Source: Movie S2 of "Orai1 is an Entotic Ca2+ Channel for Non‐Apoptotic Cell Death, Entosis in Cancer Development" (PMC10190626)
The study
The authors use human MCF7 breast cancer cells, detached from their substrate, to study entosis, in which one living cell is taken into a neighbour. They test what intracellular calcium and calcium channels do in it.

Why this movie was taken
To follow calcium close to the plasma membrane in a pair of cells during entosis. Cells express mCherry-GCaMP6s-CAAX, a membrane-targeted sensor: green (GCaMP6s) brightens when calcium rises; red (mCherry) is insensitive to calcium and shows where the reporter is. Live confocal imaging of cells in soft agarose at 37 °C; single merged panel, no drug treatment stated. The printed clock runs from 0 to 34:55, read as min:s. Scale bar 5 µm.

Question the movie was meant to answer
Does calcium near the membrane change during entosis, and if so when and where in the cells?

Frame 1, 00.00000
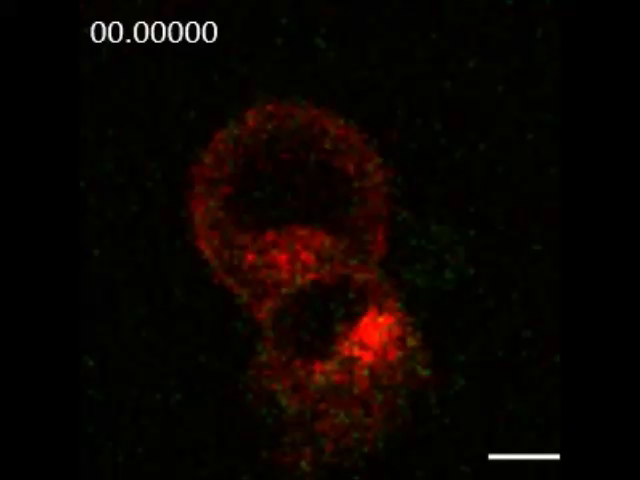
Two detached MCF7 cells are pressed together at a broad contact, apparently at or near the start of entosis. In earlier work, matrix-detached epithelial cells adhere through E-cadherin junctions, and RhoA-ROCK signalling drives actomyosin contraction in the stiffer cell, which pushes into its softer neighbour and ends up inside a vacuole. Calcium could feed into this through myosin light-chain kinase or other regulators of cortical actin, entering through plasma-membrane channels or being released from the ER. The CAAX-anchored sensor should catch such changes close to the membrane, with mCherry showing where the reporter sits.

At this moment calcium near the membrane looks low: GCaMP6s gives only scattered specks, barely above background, while mCherry outlines both cells. The larger cell is round, about 14 µm across, and its dark interior is probably mostly nucleus. Its neighbour is less regular, with a dark, probably nuclear region close to the contact and a dense mCherry pool beside it. That pool is probably reporter on Golgi or endosomal membranes, and since GCaMP6s is not bright there, it reports sensor abundance rather than calcium. Neither cell is clearly enclosed in this optical plane, so which will engulf the other cannot yet be told.

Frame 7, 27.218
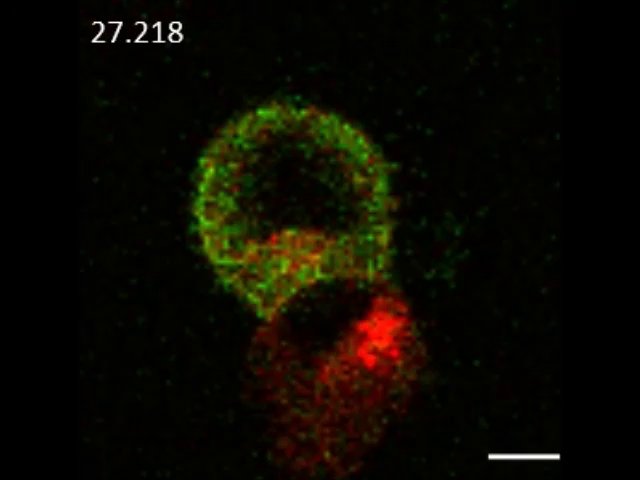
The larger, round cell has fired a calcium rise that its neighbour does not share. GCaMP6s was still near baseline at clock 13.552, but now lights this cell's whole periphery and the cytoplasm at the contact. Its mCherry shows no matching rise and its outline barely moves, so calcium rose rather than sensor amount or focus. The printed times are evenly spaced only if read as seconds, so this rise probably took under 14 s.

That speed fits channel opening, either plasma-membrane entry or ER release with or without refilling entry; one sample cannot show where it started. The neighbour stays dim despite abundant reporter, and the signal stops at the contact, arguing against a shared stimulus or rapid spread through gap junctions.

The round cell's contact face is concave, its edge tapering around the neighbour's nuclear end, so it is probably the engulfer. Calcium could activate myosin in its cortex, but no contraction or further engulfment is visible yet.

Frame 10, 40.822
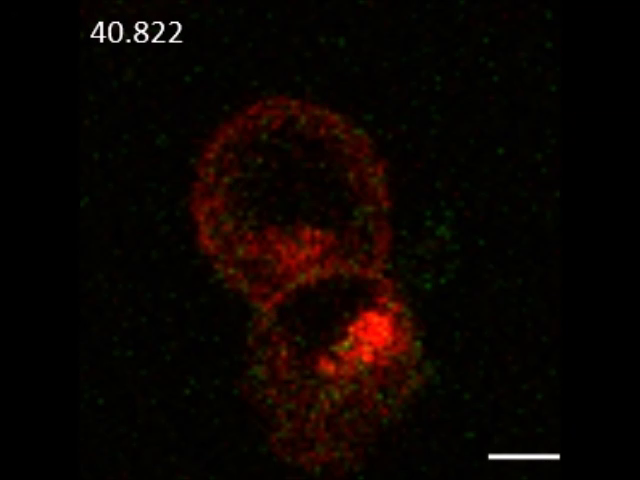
The round cell has already cleared its calcium: GCaMP6s falls back to scattered specks around its whole periphery and at the contact. mCherry still outlines the same membrane, so the sensor was neither lost nor moved out of focus. The rise appears in one sample, with low calcium at 13.552 and again at 40.822, so it lasted less than about 27 s, making this a brief transient rather than sustained entry.

GCaMP6s gives up its calcium within about a second or less in vitro (PMC5138832), much faster than the 14 s sampling, so its dimming follows the calcium: the channels probably closed quickly while plasma-membrane pumps and SERCA removed calcium from the cytosol. With one sample per 14 s, the true peak and any spread from a starting point are missed, and entry cannot be separated from ER release.

The neighbour still shows no clear rise; its reporter pool is slightly rearranged, perhaps by vesicle movement or a small focal shift. The cupped contact has not visibly deepened, so this transient produced no detectable step of engulfment, though slower effects on cortical myosin could follow.

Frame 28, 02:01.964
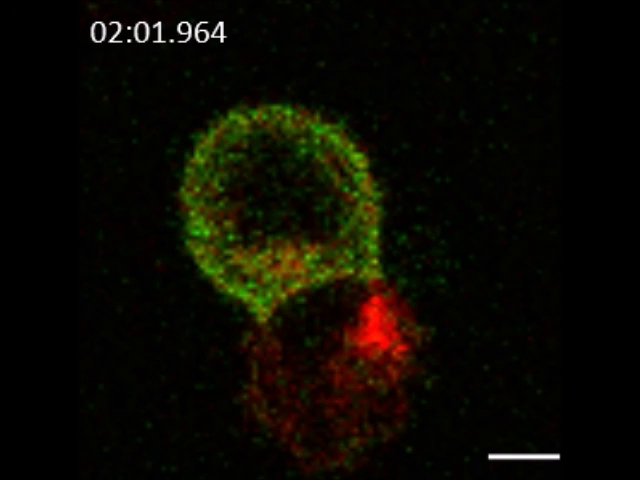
The round cell has fired a second calcium transient, about 95 s after the first. GCaMP6s stayed near baseline in every sample from 40.822 to 01:48.503, then lit the whole periphery and the cytoplasm at the contact within about 14 s, while mCherry showed no matching rise. The cell therefore recovers and fires again, as expected if its stores refill between IP3-triggered ER releases, probably supported by store-operated entry. Repeated opening of membrane channels would look similar, two events do not establish a rhythm, and brief spikes between samples could be missed.

The neighbour again stays dim, strengthening the case that the trigger acts within the round cell. The calcium signal fills the tapered lip beside the neighbour's nuclear end, confirming that this lip belongs to the round cell and supporting its role as engulfer. The neighbour's reporter pool has gradually compacted toward one side of its nucleus, through organelle movement or cell rotation. The cup has not clearly deepened.

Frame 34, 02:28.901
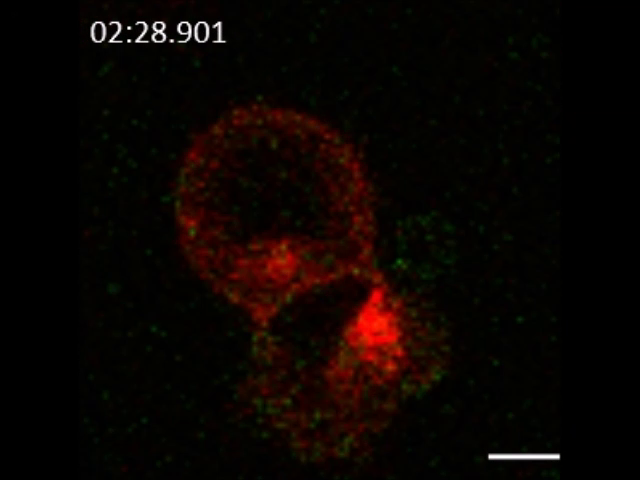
The round cell has ended its second calcium transient as quickly as its first: GCaMP6s is back to scattered specks by 02:15.420 and stays low at 02:28.901, while mCherry still marks its periphery. Each rise occupies a single sample and clears fully, so pumps and SERCA probably restore resting calcium within seconds after a brief channel opening. With GCaMP6s dim, a compact mCherry pool stands out between the round cell's nucleus and the contact, probably Golgi or recycling endosomes.

The neighbour is now the cell changing shape. After 02:15.420 its flank beside the reporter pool swells outward by about 1-2 µm, with faint GCaMP6s along the new edge. This is probably a bleb, where pressure pushes membrane off the cortex; blebbing is common in invading entotic cells, but rotation or a focal shift could also expose this edge. The faint GCaMP6s may be a small local calcium rise, but it is too near noise to call. The cup has not clearly deepened after this transient either.

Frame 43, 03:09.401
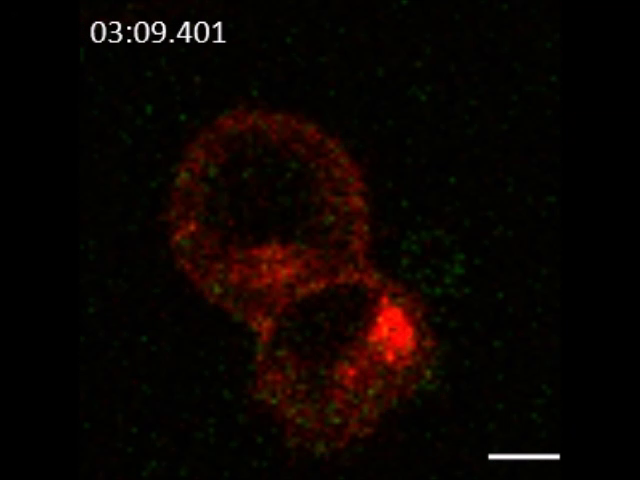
The round cell stays quiet: GCaMP6s remains at scattered specks in each sample through 03:09.401, with mCherry still marking its periphery, so the second transient has no immediate follow-up.

The neighbour is reorganising without a clear calcium rise. Its swollen flank draws back by roughly 1 µm over about 40 s, a pace that fits the bleb idea, since blebs in other cells retract within a minute or so as actomyosin rebuilds beneath the membrane. Its nuclear region looks rounder, and its reporter pool lies closer to the flank, with a small piece now apart. Cortical contraction could round up the cell and shift its organelles, but slow rotation through the optical plane would look similar. The cup has not deepened.

A faint body about 4-5 µm wide beside the contact, already present at 02:28.901, shows GCaMP6s with almost no mCherry. It may be a calcium-rich bleb or shed vesicle, but its parent cell is unclear.

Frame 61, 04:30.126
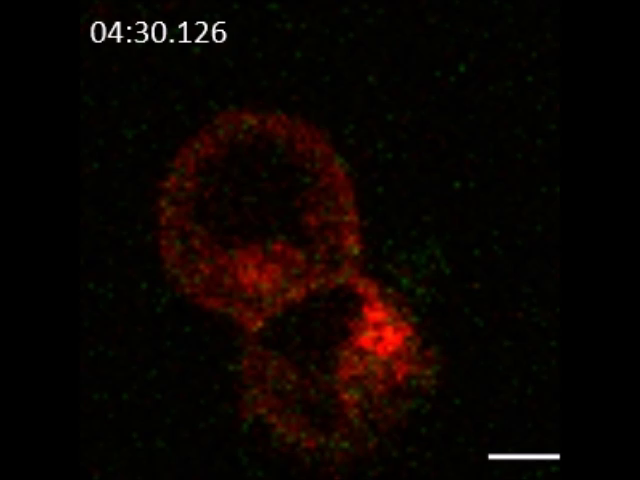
The round cell has fired a third, weaker calcium transient, about 108 s after the second; the previous gap was about 95 s. GCaMP6s brightens along its periphery, the contact face and the tapered lip at 03:49.758 with no matching mCherry rise, but the increase is only about a quarter of the first two. About a third of it remains at 04:03.203 and it is back to baseline by 04:16. Either less calcium was released or the sample caught the flank of the spike. Two similar gaps make repetitive spiking more likely, as expected from cycles of IP3-triggered ER release and refilling, although periodic channel entry remains possible and three spikes are few. The neighbour again shows no clear rise, so the activity stays in the probable engulfer.

The cup is no deeper. If anything, the contact is flatter by 04:30.126, so these spikes are not each driving a visible step of engulfment. The neighbour's mCherry pool loosens into several clumps and its dark nuclear region becomes more angular, perhaps through vesicle movement, nuclear deformation or rotation through the plane. The faint GCaMP6s body dims, by calcium loss or drift out of focus.

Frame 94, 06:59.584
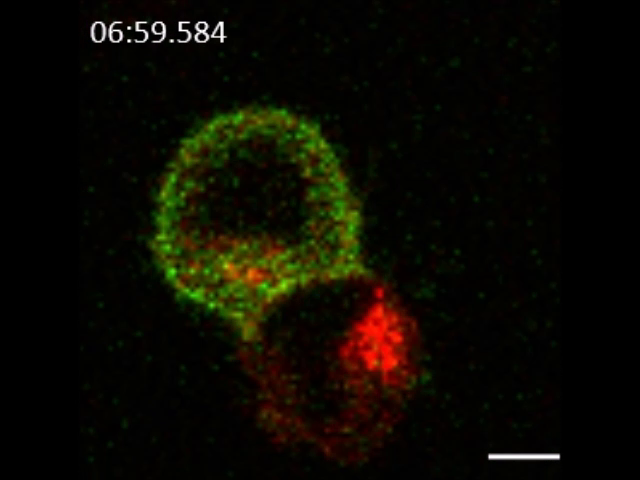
The round cell keeps spiking, firing a fourth calcium transient at 05:11.289 and a fifth at 06:59.584. GCaMP6s lights its whole periphery and contact face both times without a matching mCherry rise. The fourth takes longer to clear, about half of it remaining one sample later, before baseline returns at 05:38.284. Five spikes, about 80-110 s apart, make an irregular oscillator more convincing, probably ER release with refilling; periodic membrane entry still fits, and sampling could miss spikes. The neighbour stays dim, so oscillation remains confined to the probable engulfer.

The contact has regained an evenly curved cup around the neighbour's nuclear end, already apparent by 05:38.284. This reverses the earlier flattening but is not clear net engulfment. The neighbour pushes its rear out by about 1 µm from 05:52 and its dark nuclear region stretches toward that end, while its flank draws in about 1 µm and its reporter pool consolidates. Cortical contraction at the flank could drive cytoplasm and nucleus rearward, although rotation could look similar.

The faint GCaMP6s body reappears as a ring around 06:05-06:32, then almost vanishes, favouring a membrane-bound bleb or vesicle drifting through focus over steady calcium loss.

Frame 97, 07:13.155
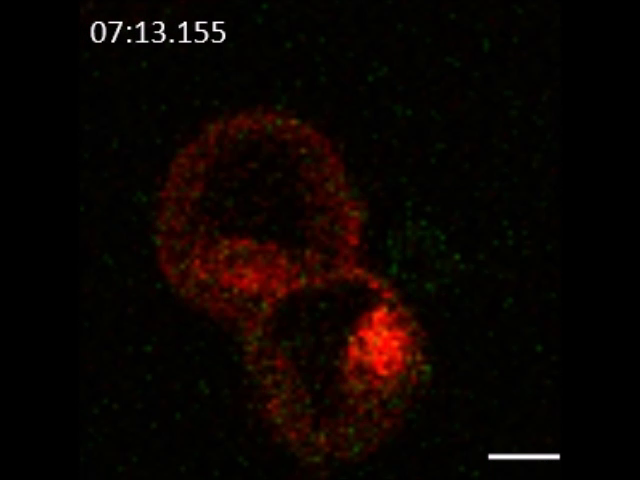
The round cell has shut off its fifth calcium transient within one 14 s sample. GCaMP6s falls from bright around the whole periphery to scattered specks, including at the contact and tapered lip, while mCherry still marks the same membrane and the compact internal pool near the contact. The fall is as complete as after the first two spikes and faster than after the fourth, so calcium clearance, probably by SERCA and plasma-membrane pumps, shows no sign of tiring after repeated firing. Such full recovery between spikes suits an oscillator, but does not separate ER release from channel entry.

The cup keeps its curve and depth, so this spike again brings no immediate engulfment step. A thin mCherry line now runs from the contact edge over the neighbour's nuclear end toward its reporter pool. It could be the round cell's lip or the neighbour's own membrane, so it is not evidence of advance. The neighbour shows no clear calcium rise, and its pool is slightly more compact.

The faint GCaMP6s body beside the contact returns, just as the round cell goes dim, so its signal does not follow that cell's spikes; drift through focus remains likely.

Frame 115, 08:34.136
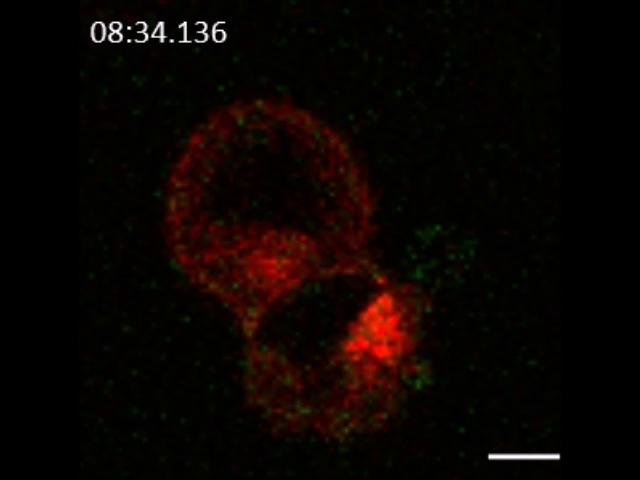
The neighbour is remodelling its free end while the round cell rests between spikes. The neighbour's tapered rear bulges on the side opposite its reporter pool by 07:53.687, becomes lobed, then blunts, leaving the cell about 1-1.5 µm shorter by 08:34.136. Its dark nuclear region changes from a shape stretching rearward to an oval against the cup, with reporter-bearing cytoplasm behind it. Rear actomyosin contraction could push cytoplasm into blebs and the nucleus toward the contact; invading entotic cells are known to bleb and to build an actin-rich cup at their rear (PMC4091095). Rotation through the plane could look the same. The neighbour's GCaMP6s stays low throughout, so no sampled calcium rise accompanies this.

The round cell has stayed near baseline for about 95 s since its fifth spike, within its earlier gaps. Its cup fits the nuclear end smoothly but is not clearly deeper.

A second small body, about 2 µm wide with GCaMP6s but little mCherry, becomes distinct on the neighbour's flank from 08:20.732. It may be a calcium-rich bleb or vesicle, but its origin is unclear.

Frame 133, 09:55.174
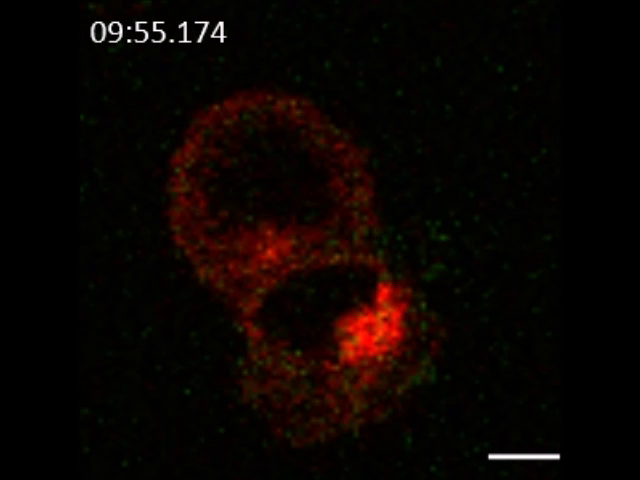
The round cell fires a sixth calcium transient at 08:47.739, 108 s after the fifth. GCaMP6s lights its whole periphery and contact face, then is back near baseline by 09:01.222 and stays low through 09:55.174. The last two gaps are both about 108 s, so the oscillator is persisting and perhaps settling, although 14 s sampling blurs its rhythm. ER release with refilling still fits, as does periodic membrane entry.

The spike also marks the round cell's territory: GCaMP6s ends near the contact edge, short of the neighbour's reporter pool. The thin mCherry link there is therefore probably the neighbour's own membrane rather than an advancing lip.

Without a clear calcium rise, the neighbour pushes its rear out again by roughly 1 µm from about 09:01, partly undoing its earlier shortening. Its nuclear region broadens against the cup, while the round cell becomes slightly egg-shaped. Reversible blebbing and mutual pressure could explain this, as could rotation; net engulfment remains unproven.

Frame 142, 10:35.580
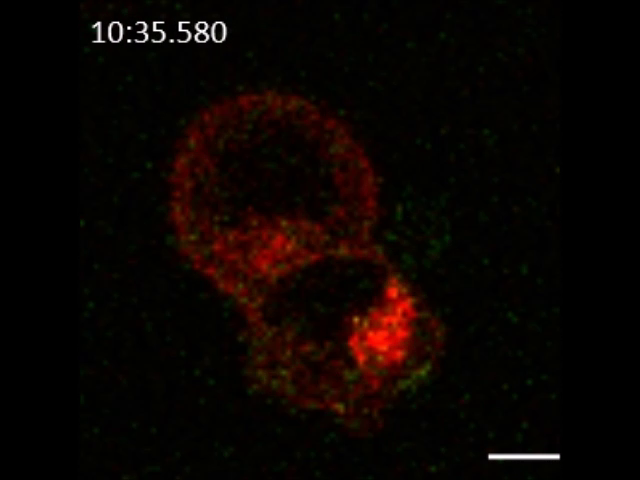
The neighbour pulls its free rear in again while the round cell stays quiet. Its tapered rear holds until 10:08.675, then rounds off by 10:22.097, with the edge drawing in by up to about 1 µm. By 10:35.580 a small, faint knob, about 3 µm across, sticks out from that edge. Rear cortical contraction followed by a new bleb would explain this sequence, as would rotation through the plane. These back-and-forth changes still bring no clear deepening of the cup.

The neighbour shows no cell-wide calcium rise, but weak GCaMP6s now follows a short arc of its flank beyond the reporter pool. The small body noted there earlier may therefore be part of this cell's own edge, perhaps a bleb with locally raised calcium, though the signal is close to noise.

The round cell is slightly rounder, and its GCaMP6s stays near baseline 108 s after its sixth spike. Since the last two gaps were about 108 s, the next spike is due or running late, or fell between samples.

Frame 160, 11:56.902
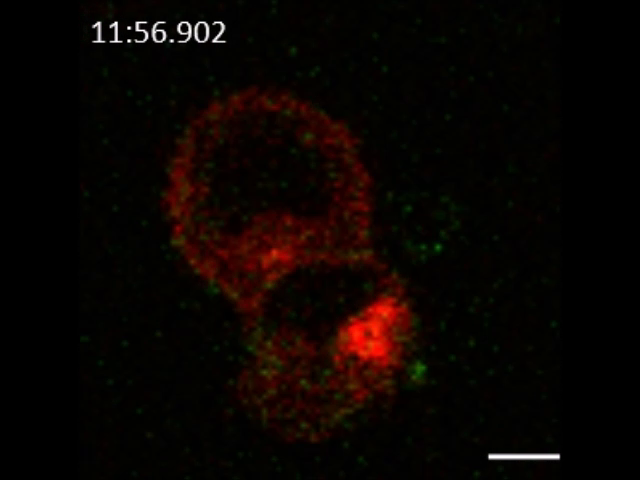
The round cell fires a seventh calcium transient at 11:16.154, about 148 s after the sixth. GCaMP6s brightens along its periphery and contact face without a matching mCherry rise, then returns near baseline by 11:29.632 and stays low. This is the longest gap so far, so the rhythm is not settling at 108 s as I suggested, unless sampling missed a spike. Variable gaps suit IP3-triggered ER release, where each spike starts by chance once the stores and receptors recover, but intermittent channel entry still fits.

The neighbour, without a clear calcium rise, draws in its flank beyond the reporter pool by about 2 µm while its rear fills into a smooth lobe. Flank contraction could push cytoplasm rearward, although rotation could look similar. The cup is no deeper.

As the flank withdraws, a compact GCaMP6s spot stays just outside it, distinct by 11:43.326. This favours a shed vesicle or bleb remnant over the neighbour's own edge, as I suggested earlier; a thin connection could be out of plane.

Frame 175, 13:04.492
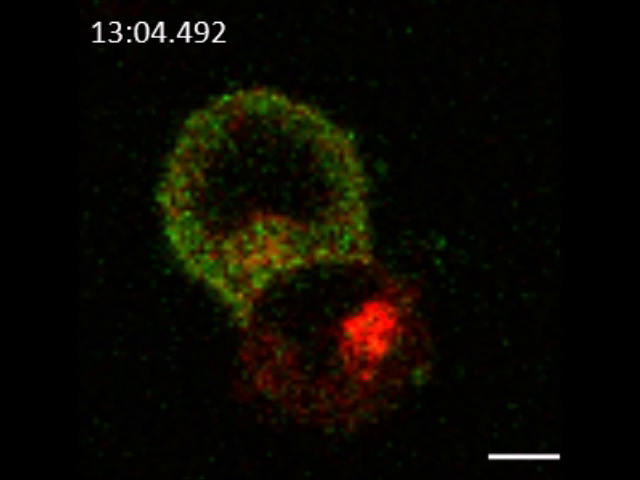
The round cell fires an eighth calcium transient at 13:04.492, 108 s after the seventh. GCaMP6s was near baseline at 12:50.940, then lights the whole periphery, contact face and tapered lip with no matching mCherry rise. The oscillator is therefore not running down after its 148 s pause. Gaps of about 80-150 s, often near 108 s, fit ER release that becomes possible again only after a recovery period, though periodic channel entry remains possible. The lit lip reaches no farther around the neighbour, so the cup is no deeper.

The neighbour, still without a calcium rise, swells its flank back out by about 1-2 µm from 12:37 while its rear shortens slightly and becomes rounder. Its dark nuclear region extends rearward again. Cytoplasm probably shifts as cortical tension changes, unless the cell is rotating.

The GCaMP6s spot holds its place, and faint mCherry now surrounds it. This weakens my shed-vesicle reading: the spot may be attached to the neighbour, or simply overlapped by its swelling flank.

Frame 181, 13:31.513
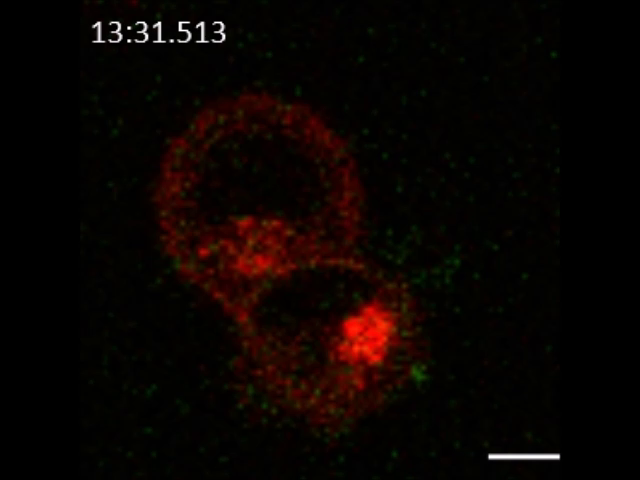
The round cell ends its eighth calcium transient within one 14 s sample. GCaMP6s is back to sparse specks around its periphery, contact face and lip by 13:17.973 and stays low at 13:31.513, while mCherry still marks the same membrane. Clearance is as complete as after earlier spikes, so the pumps are still keeping up. The cup's curve and depth hold, so again no engulfment step follows within the next half minute.

The neighbour stays low in calcium, but its dark nuclear region, still stretched rearward at 13:17.973, becomes an oval against the cup by 13:31.513, with speckled cytoplasm behind it. The nucleus may be pressed forward by rear contraction, as suggested for the similar change near 08:34. A switch this fast, without clear shortening of the cell, fits rotation or a focal shift at least as well.

The GCaMP6s spot at the neighbour's flank persists as the round cell goes dim, so its signal is independent of those spikes. Its attachment remains unresolved.

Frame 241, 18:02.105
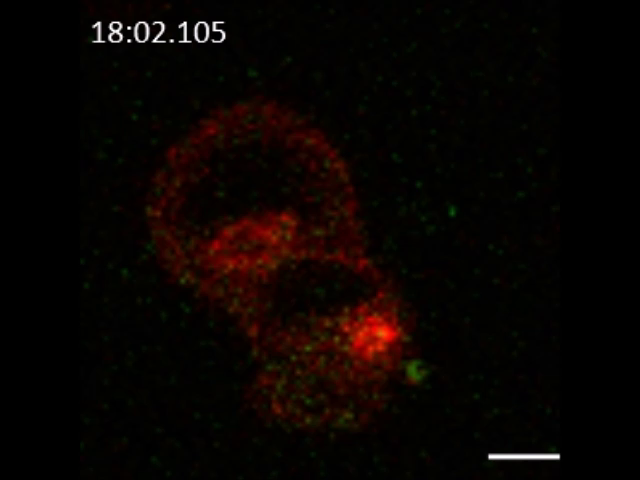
The neighbour begins to move into the round cell, while the round cell falls calcium-silent. The contact holds its depth until about 16:00, then advances about 1.5 µm by 18:02, and the round cell's dark interior flattens as its far edge keeps its curve. The neighbour stays about 12-13 µm long, so it shifts inward as a whole. Slow actomyosin-driven invasion with spreading adhesion fits; rotation through the plane could contribute. Its rear is lobed at 14:12, tapers by 17:21, then draws in about 1 µm to a rounded lobe behind a slight waist at 18:02, as cortical contraction behind the nucleus would produce.

The round cell shows no transient in any 14 s sample since 13:04, a pause of about 5 min, twice its longest earlier gap. Spikes shorter than the sampling could hide, but every earlier spike was caught once every 80-150 s, so the oscillator has probably slowed or paused. The advance therefore needs no sampled spike in the engulfer. The neighbour has no clear rise either.

Its reporter pool shrinks and dims while the round cell's mCherry holds steady, so vesicle dispersal or rotation is likelier than bleaching. The GCaMP6s spot is now a crescent about 1.7 µm wide outside its flank, favouring a membrane-bound bleb or vesicle, possibly with high calcium.

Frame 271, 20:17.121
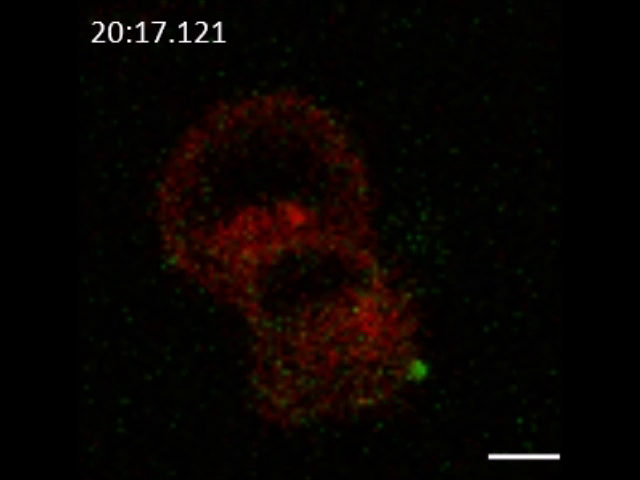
The neighbour advances about another 0.5 µm into the round cell by 19:09, then holds there. The round cell shows no transient in any 14 s sample, so its silence since 13:04 now exceeds 7 min: the oscillator has slowed sharply or stopped, and this advance came without a sampled spike.

The neighbour loses its compact reporter pool, whose mCherry fades and spreads into the cytoplasm behind the nucleus between 18:42 and 20:17. The round cell's own internal pool stays bright, so general bleaching is unlikely to explain this. Golgi or endosomal membranes may be dispersing, or the pool may be rotating out of the plane. The rear changes too: its lobe and waist give way to a tapered end by 18:15, then a broader, squarer one by 19:50. Shifting cortical tension or rotation would fit, and no clear calcium rise accompanies it.

The GCaMP6s crescent condenses into a brighter spot about 1.5 µm wide beside the flank, with little mCherry. A vesicle or bleb remnant with high calcium still fits, though focus could brighten it.

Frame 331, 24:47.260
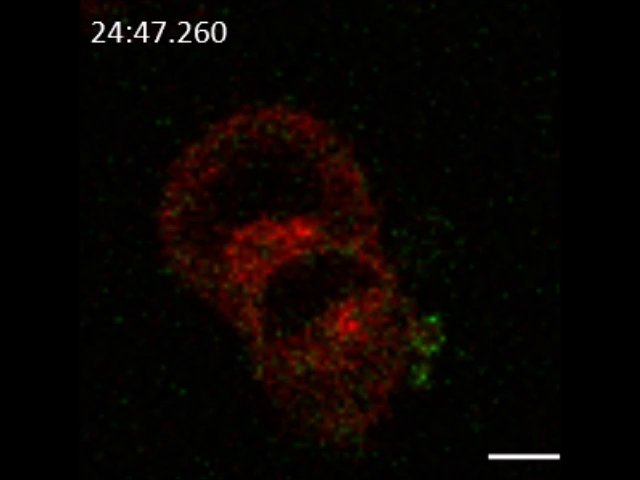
The round cell fires again after nearly 8 min of silence: a ninth calcium transient at 20:57 and a tenth, stronger one 81 s later at 22:18, the latter fading through 22:32. No other sample rises, so these are two closely spaced spikes followed by quiet to 24:47. Both light the periphery and contact face without a matching mCherry rise, and both mark the lip, which now reaches about 4-5 µm past the deepest point of contact on each side of the neighbour's nuclear end, against about 1-2 µm at 13:04. The probable engulfer has therefore wrapped farther around its neighbour since its last spike, and rotation alone would not readily lengthen the lip on both sides.

The neighbour's body stays dim at both spikes, so the trigger still appears private to the engulfer. It gathers its dispersed reporter pool into a compact focus beside the nucleus, and its rear extends about 1-1.5 µm at the end. From 24:20 a body 2-3 µm wide with both mCherry and GCaMP6s bulges from its flank above the persistent spot, its GCaMP6s brighter at 24:47, and the rear tip carries a weaker patch. These are probably blebs with locally raised calcium, as in expanding blebs of other carcinoma cells, where STIM-Orai1 entry supplies it (PMC7817837); that source is untested here.

